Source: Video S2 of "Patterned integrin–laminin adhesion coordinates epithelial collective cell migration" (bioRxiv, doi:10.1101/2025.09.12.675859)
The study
The posterior lateral line primordium is a group of epithelial cells that migrates along the trunk of the zebrafish embryo and deposits sense-organ clusters (neuromasts). The deposited neuromasts are linked by a chain of interneuromast cells, which lies along the lateral line nerve. The authors use mutants to ask what integrin receptors and laminin α5 (gene lama5), a basement membrane protein, do in this system.

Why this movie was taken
It is the control for movies of lama5 mutants. The embryo is labelled lama5 +/?, meaning a wild-type or heterozygous sibling. It carries cldnb:GFP, a membrane-targeted GFP, shown in grey, that marks lateral line cells; the paper notes that it also labels skin. Single panel, live imaging of the interneuromast chain, begun at 30 hours post-fertilisation. The printed clock runs from 00:00 to 02:08 h over 30 frames, about 4.4 min apart if evenly spaced. Scale bar 20 µm.

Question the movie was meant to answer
How do interneuromast cells behave over about two hours in a control embryo, in shape, movement and arrangement?

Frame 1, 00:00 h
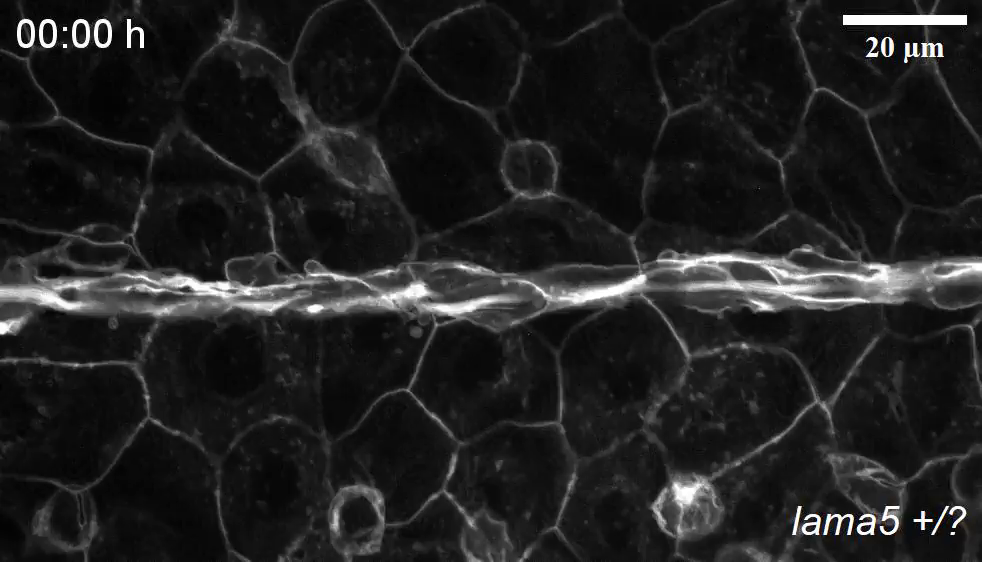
The interneuromast cells here form an unbroken chain beneath the skin, the strand the migrating primordium leaves behind between neuromasts. From other work, these cells are stretched-out progenitors that can later build additional neuromasts, and signals from the lateral line nerve and its Schwann cells hold them back until then (PMC4823859, PMC9285731). The chain lies between skin and muscle, close to basement membrane, where integrins can grip laminins such as laminin α5. The experiment asks whether that grip keeps the cells flat, extended and in line; this sibling, with at least one working lama5 copy, sets the normal baseline. Laminin is not labelled, so adhesion has to be inferred from cell shape.

At 30 hpf the cells are already strongly elongated along the trunk axis, their membranes overlapping in a band roughly 5 to 10 µm wide. A smooth, straight cable inside the band is most likely the lateral line nerve, because cldnb:GFP also marks the lateral line ganglion (PMC3957165) and an identical cable runs through stretches empty of interneuromast cells in this study's lama5 mutants. The brightest places are probably nerve and stacked cell membranes together. Lens-shaped outlines are probably individual cell bodies, wider where the nucleus sits. Small rounded bulges and loops along the edge suggest active membrane, though one frame cannot show whether they move. Over and around the chain, large polygonal skin cells form a closed sheet, interrupted by small round cells, possibly ionocytes.

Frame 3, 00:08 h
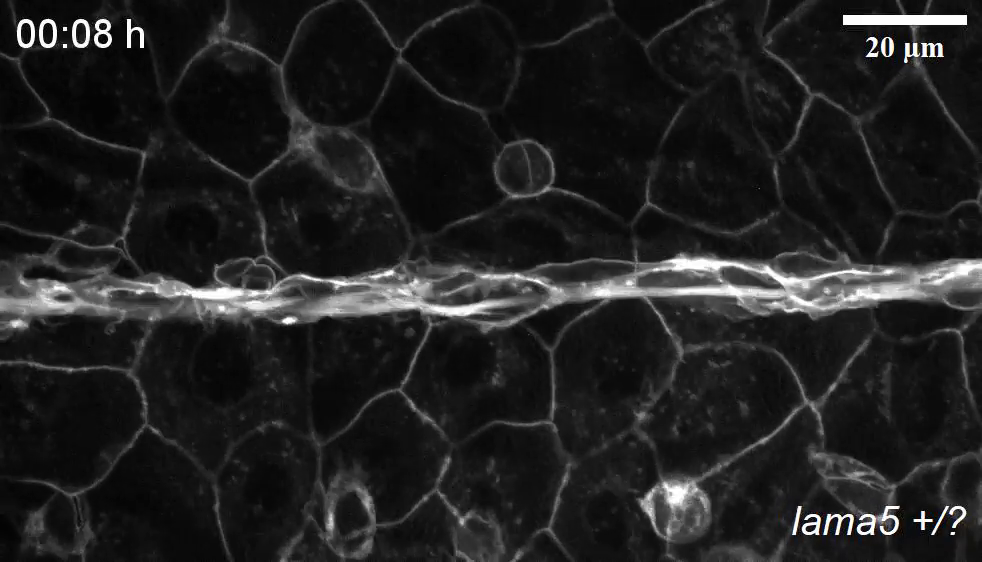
The interneuromast cells turn out to be restless inside a stable cord: they change outline and shift against one another within minutes, while the chain stays unbroken, narrow and straight. In the stretch nearest the scale bar, a pointed, lens-shaped outline and the membrane crossing at its tip move about 3 µm along the chain relative to the overlying skin junctions. A small bulge there broadens into a low, lens-shaped lobe, and farther along the chain another bulge resolves into two rounded loops. The bulges suspected earlier are therefore dynamic.

Probably cortical actin and local adhesion turnover push these membranes out, while cell-cell junctions and grip on the matrix keep the cells in line; neither is labelled. Surface protrusions could also account for some of the motion without whole cells moving.

Most skin junctions keep their arrangement, but one flat surface cell above the chain, near the scale bar, is probably dividing: borders on its opposite sides buckle to points and close in on each other, one by about 6 µm, as a cleavage furrow dragging in its neighbours' junctions would do. Elsewhere a small round skin cell now shows a clear membrane across its middle, possibly two paired cells, although a slight focus change could have revealed it.

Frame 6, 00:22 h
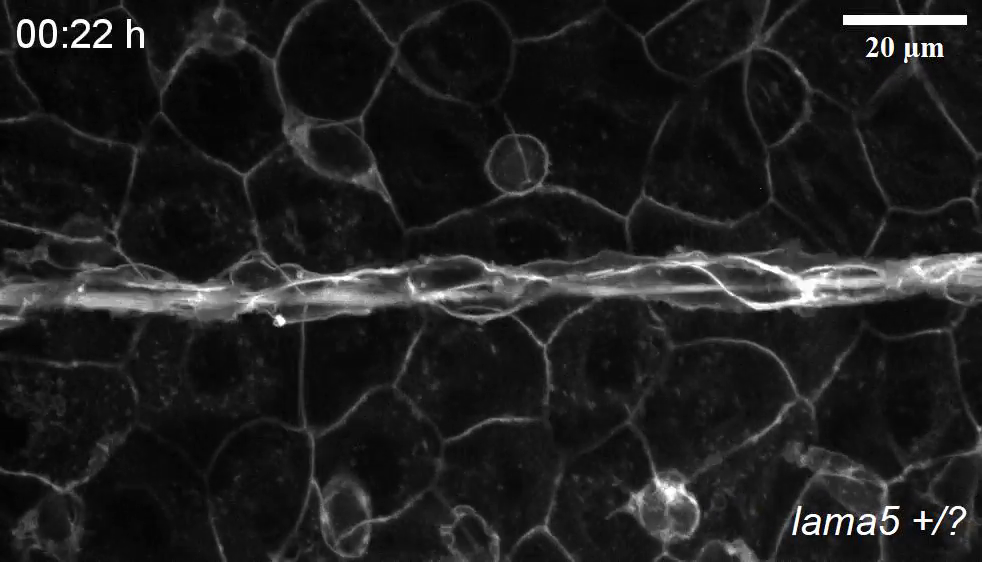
The interneuromast cells keep sliding and reshaping within the cord, and this interval suggests that whole cell bodies take part. In the stretch nearest the scale bar, a lens-shaped outline lengthens from roughly 10 to 17 µm. One of its bounding membranes sweeps step by step from mid-chain to the chain's edge, and the bright junction at its tip advances about 4 µm relative to the skin. This steady progression suggests a cell body moving or spreading between its neighbours, although cells sliding apart to expose an outline could look similar.

Smaller protrusions turn over faster: the paired loops farther along collapse into a low lobe within about 5 min. Probably the cells remodel their contacts while retaining enough adhesion to stay in line, since the chain neither breaks nor buckles.

In the skin above, the two border points meet by 00:13 and cut off an oval cell about 11 by 16 µm that keeps its new borders, which supports the division reading. The membrane across the small round skin cell persists, so it is not focus flicker, but it now aligns with an adjoining skin junction and may simply pass over that cell.

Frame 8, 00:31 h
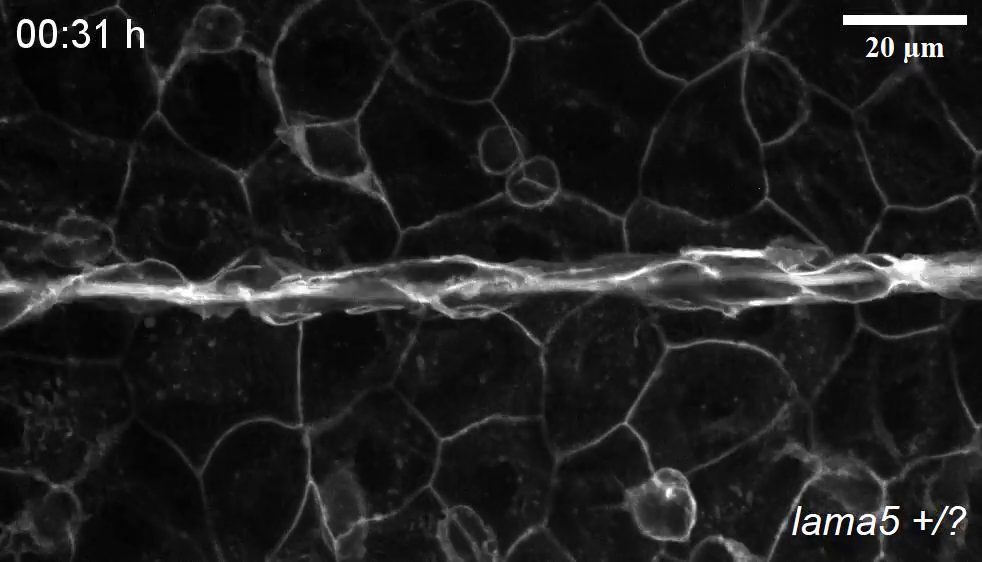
The interneuromast cells keep rearranging their contacts inside an unbroken cord, but the steady advance seen earlier does not continue. In the stretch nearest the scale bar, the bright junction at the tip of the lens-shaped outline stops advancing by 00:26, then opens into separate crossing membranes by 00:31. Over the same step, the oblique membrane behind it largely disappears, leaving a longer outline, while a ruffled flap spreads along the chain's opposite edge. Probably overlapping cells or thin sheets shift past one another as contacts turn over; this weakens the case for one cell body moving steadily forward.

In the skin, one small round cell probably divides: a 10 µm sphere becomes two lobes at 00:26 and two touching spheres of about 7 to 8 µm at 00:31. That favours mitotic rounding over my ionocyte suggestion, although two stacked cells sliding apart remain possible without a nuclear marker. The line across it was most likely an overlying skin junction, which still crosses one daughter.

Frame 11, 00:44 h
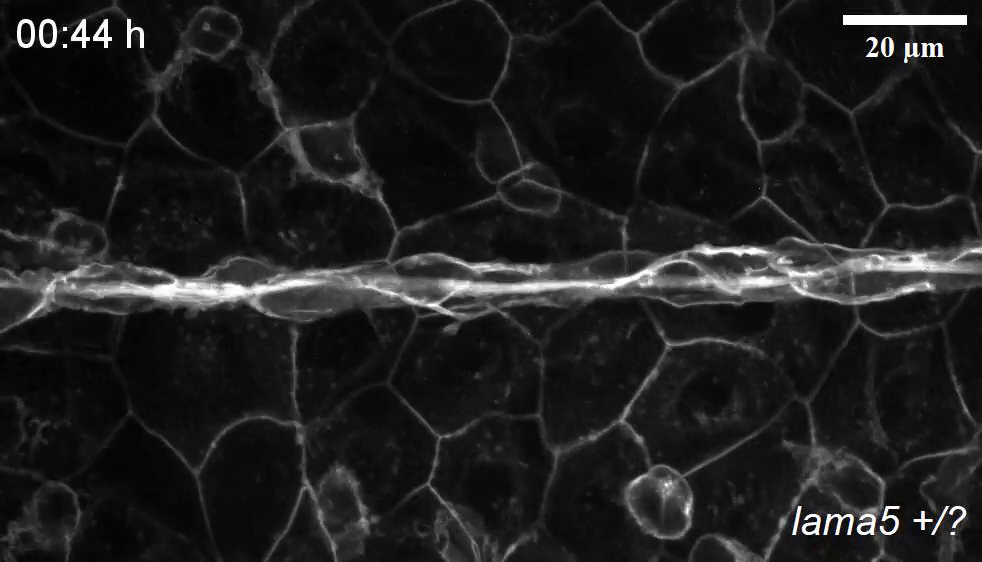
The interneuromast cells keep exchanging contacts, and here a compact junction comes apart while the cord stays whole. The bright node beneath the scale bar, probably several stacked membranes, holds its place through 00:39, then disperses by 00:44 into separate strands beside a lens-shaped outline roughly 20 µm long. The ruffled flap near it smooths from 00:35 into a low, continuous edge, so some protrusions seem to settle into stable borders. Farther along, ragged membrane gives way to another smooth, elongated outline that persists from 00:35, while a thin process newly pokes a few micrometres beyond the chain at 00:44. Probably cells spread over and past their neighbours, with enough contacts always kept to hold the line, though shifting overlap could expose similar outlines.

The two small round skin cells lose their spherical shape: one becomes faint and irregular, the other widens from about 8 to 10 µm. Daughters flattening after mitosis would do this, which strengthens the division reading, still without a nuclear marker.

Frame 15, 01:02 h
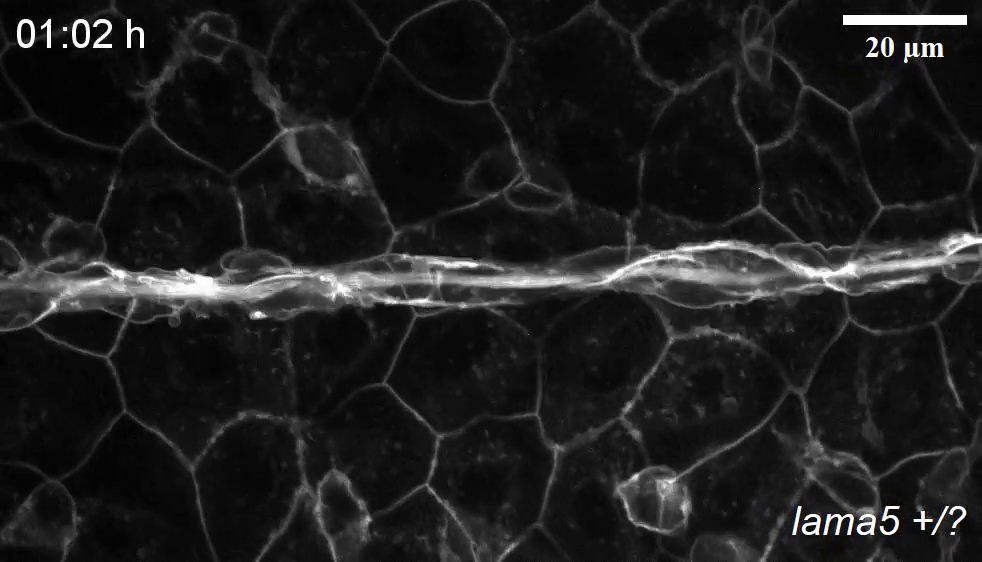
The interneuromast cells pull their loose contacts back together: in the stretch nearest the scale bar, tangled membranes give way to two smooth outlines meeting at a compact, bright crossing. A membrane tip there advances about 7 µm along the chain relative to a skin junction, mostly by 00:53, meets another membrane to form an X, then creeps on and tightens by 01:02. The inner membrane behind it fades after 00:57, leaving one lens-shaped outline roughly 30 µm long. Contact loss is therefore local and followed by new contact formation, probably as cells or thin sheets spread over neighbours; stacked membranes could look similar without a true junction.

Mid-chain, the process that poked out at 00:44 is withdrawn by 01:02, while a rounded lobe grows on the opposite edge farther along. The cord stays unbroken, so protrusion here does not lead to escape.

In the skin, the wider presumed daughter keeps a bright, lens-shaped border on the chain side of the overlying junction while the rest of its outline dims to a haze by 00:53. Its sister stays visible beside it. Both probably lie beneath the surface layer and change depth or spread, rather than one of them thinning into a lens.

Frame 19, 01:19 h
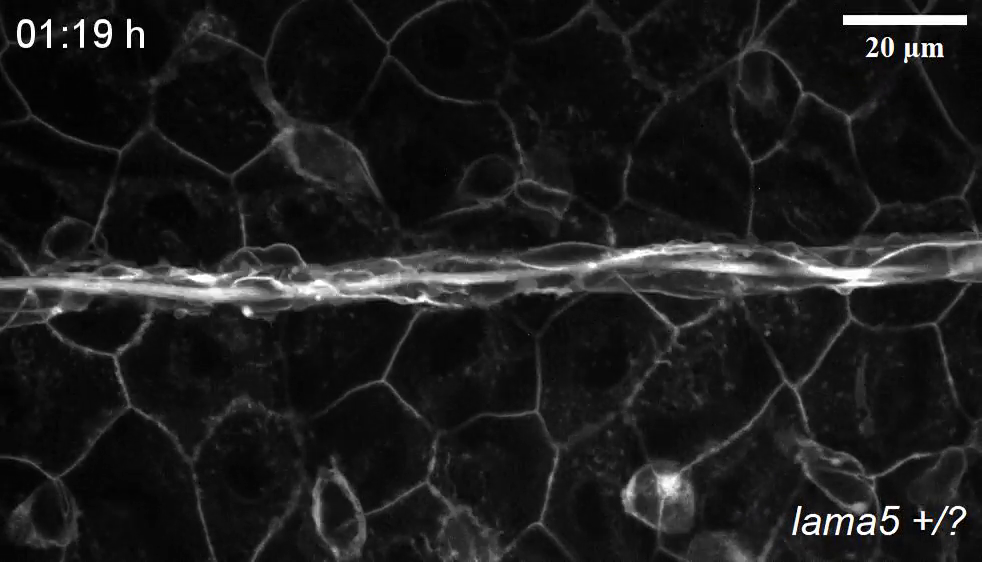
The interneuromast cells make a new contact mid-chain, again by extending along the cord. Loose, roughly parallel membranes reorganise between 01:02 and 01:10 into a tapered outline whose tip reaches about 10 µm farther along the chain. The tip then slows; small loops fill the gap to the neighbouring membrane crossing by 01:15, and the membranes meet by 01:19. Probably a cell or thin sheet extends quickly along its neighbours, then pauses to build contact, though sliding overlap could look similar. The compact crossing beneath the scale bar survives, so some contacts outlast the turnover around them. Elsewhere a lobe keeps swelling on the chain's edge, yet no cell leaves.

A flat skin cell lying across the chain near the scale bar probably divides. Its borders on opposite sides of the chain buckle to points from about 01:10, each advances several micrometres, and by 01:19 a straight new border enters the chain from either side. Such paired points converging within about ten minutes fit a cytokinetic furrow pulling neighbours' junctions inward better than crawling, though the meeting point is hidden by the bright chain and no nuclear marker confirms it. In other work, surface skin cells proliferate little only after 36 hpf (PMC4169241).

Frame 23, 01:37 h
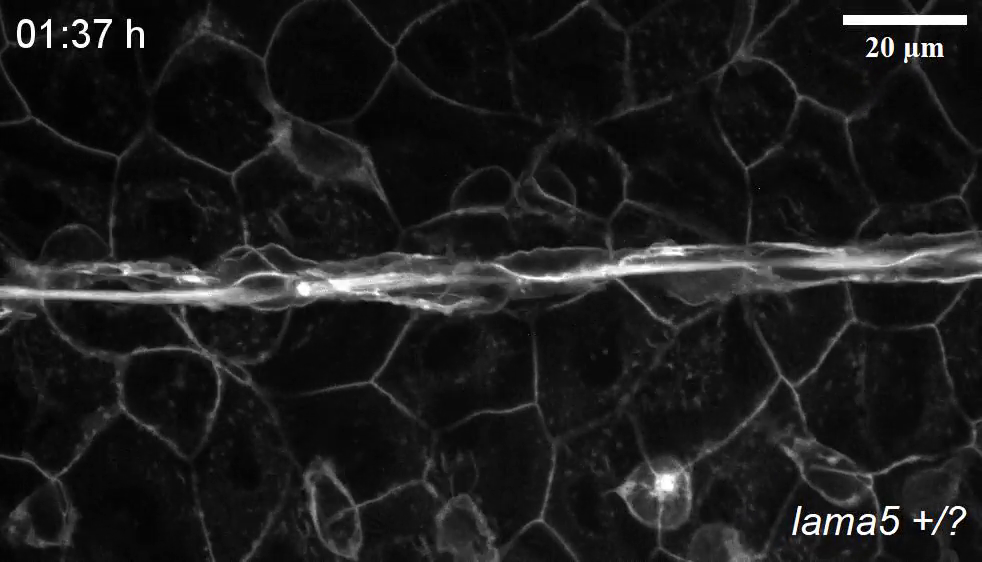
The interneuromast cells keep breaking and rebuilding contacts without breaking the line. The compact crossing beneath the scale bar holds until 01:28, then loosens into smooth strands by 01:37, so its persistence was temporary. Nearby, a faint, sheet-like lobe spreads from the chain's edge from 01:28. At the chain's far end, ragged interneuromast membranes part slightly from a smooth, straight cable, most likely the lateral line nerve, which makes a steady track while the cells beside it move. A bright sphere about 2 µm wide shifts along the chain after 01:28, perhaps a vesicle or cell fragment.

In the skin below the far end, a large flat cell probably divides. Its dark nuclear shadow fades between 01:19 and 01:28, borders on its opposite sides then point toward each other, and by 01:33 they meet. This leaves a compact, smooth-edged cell roughly 17 µm across and a dome-shaped partner against the chain. A furrow closing within one or two frames fits cytokinesis; neighbours advancing over a shrinking cell remain possible without a nuclear marker.

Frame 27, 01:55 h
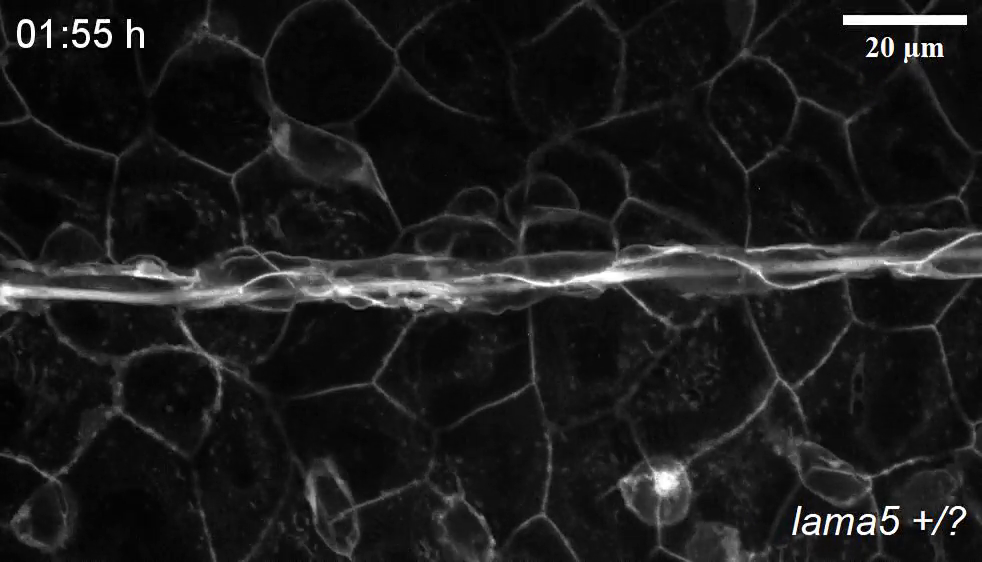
The interneuromast cells keep alternating between loose and ordered contacts, while the chain stays unbroken and in line. Mid-chain, a smooth membrane's tip draws back about 2 µm by 01:46, then a thin process extends roughly 8 µm beyond it, mostly after 01:50, and overlaps the ragged membranes next along. Probably a cell probes along its neighbours, again guided by the chain or its nerve, though sliding overlap could also expose the line. Beneath the scale bar, parallel strands reorganise from 01:46 into a smooth, winding outline nearly 30 µm long, as the sheet-like lobe beside it narrows.

The bright sphere breaks into puncta by 01:46 and is gone by 01:55, which fits a transient vesicle or membrane fragment.

A skin cell lying across mid-chain probably divides too. The border above the chain draws to a point at 01:41, and by 01:46 a junction about 7 µm long runs from it into the chain. Below the chain a V-shaped corner has closed into one straight border in line with it. Opposite borders pinching one cell fit a cleavage furrow better than a neighbour exchange, though the chain hides where they meet. The compact cell below the far end stays flat and smooth-edged, as a settling daughter would.

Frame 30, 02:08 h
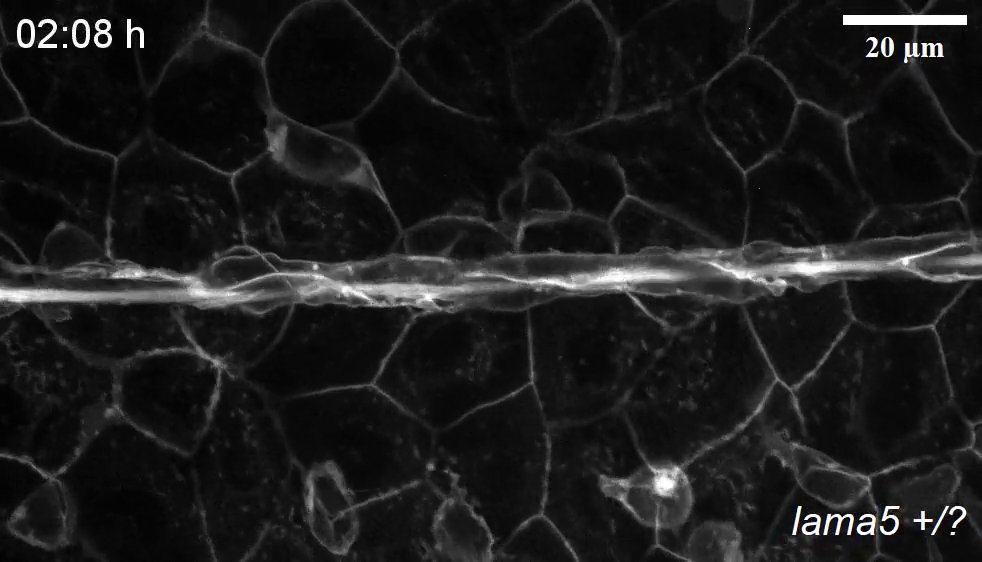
The interneuromast cells end the recording as they began, remodelling their borders inside an intact line. Beneath the scale bar, the smooth winding membrane survives to 02:04 while its oblique part shifts a few micrometres back along the chain. By 02:08 its far stretch has given way to a ragged, looped tip. Probably a cell edge lost its contact and ruffled as it withdrew, though a changed overlap could look similar. Quiet borders can thus fail within one 4-minute step. Mid-chain, the tangled membranes condense.

In the skin above mid-chain, one presumed daughter of the small round cell shrinks from about 7 µm to a faint remnant, while its sister turns from rounded to angular; the first may be sinking out of focus or flattening. Below the chain, a round cell with a bright spot where surface junctions meet again pushes out a blunt process about 3 to 4 µm long, much like one seen at 01:28. It may be probing while inserting into the surface layer, but that is a guess.

Over two hours this control chain never opens a gap, buckles or visibly loses a cell. Adhesion strong enough to hold the line along the nerve yet loose enough to allow sliding would explain this, but the movie cannot separate matrix grip, cell-cell junctions and attachment to the nerve.

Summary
Interneuromast cells form a cellular cord between neuromasts, and this control cord stays intact while its cells constantly remodel their borders. At 00:00 the cells are already elongated and overlapping in a narrow chain around a straight cable, most likely the lateral line nerve. From 00:08 to 00:22 one outline lengthens from about 10 to 17 µm and its tip advances about 4 µm. The bright contact at that tip opens by 00:31; a second one, some 17 µm farther along, disperses by 00:44, and a new compact crossing forms by 01:02. Mid-chain, a tapered edge extends about 10 µm by 01:10 and meets its neighbour by 01:19. The compact crossing holds until 01:28 and loosens by 01:37. A thin process extends along the chain by 01:55, and another edge becomes ragged by 02:08. Lobes come and go throughout. Probably cell-cell junctions and matrix grip hold the line while individual contacts turn over; neither is labelled. In the overlying skin, one round cell probably divided between 00:26 and 00:31, and four flat cells appear to be cleaved in two (by 00:13, 01:19, 01:33 and 01:46).

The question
The movie answers this partly. In this control embryo, interneuromast cells stay elongated and aligned in a straight, gap-free chain, a band mostly 4 to 10 µm wide; 00:00, 01:02 and 02:08 show this best. Their borders shift by several micrometres within minutes, and contacts form and fail (00:22, 00:44, 01:02, 01:37). No cell visibly leaves the chain, and no division is visible within it. Whole-cell movement is unresolved: every cell carries the same membrane marker, so sliding cells, spreading sheets and changing overlap look alike, and the nerve adds signal along the chain. In this study's lama5 mutant movies, stretches of the cable lie bare and cells spread sideways, so coherence is what this control adds. One embryo without labelled laminin or integrin cannot itself show what laminin α5 does.

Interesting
1. The longest extensions follow the chain (01:02–01:10, 01:50–01:55), whereas sideways lobes stay short. Neighbouring cells, nerve or matrix could guide protrusion. The straight cable persists in the lama5 mutants while their cells fall out of line, so the nerve alone is probably not enough. I am moderately sure of the bias, not the guide. Mosaic membrane labels, a separate axon label and nerve ablation would test it.

2. Flat skin cells seem to divide directly over the chain (01:10–01:19 and 01:33–01:46), new borders entering it from both sides, yet the chain does not break. I am fairly sure that opposite borders converge, less sure that this is cytokinesis, since the chain hides the meeting point. A nuclear and actin label with depth-resolved imaging would settle it and show whether skin furrows disturb the chain.

3. A small round skin cell below the chain has a bright spot where surface junctions meet. The spot dims from about 00:26, is faintest near 00:53 and is bright again by 01:24, and the cell puts out short processes more than once (00:22, 01:28, 02:08). It could be an ionocyte-like cell remodelling an apical surface, though a depth shift could contribute to the dimming. I am fairly sure of the change but not of identity. Ionocyte and apical markers with depth-resolved imaging would test this.

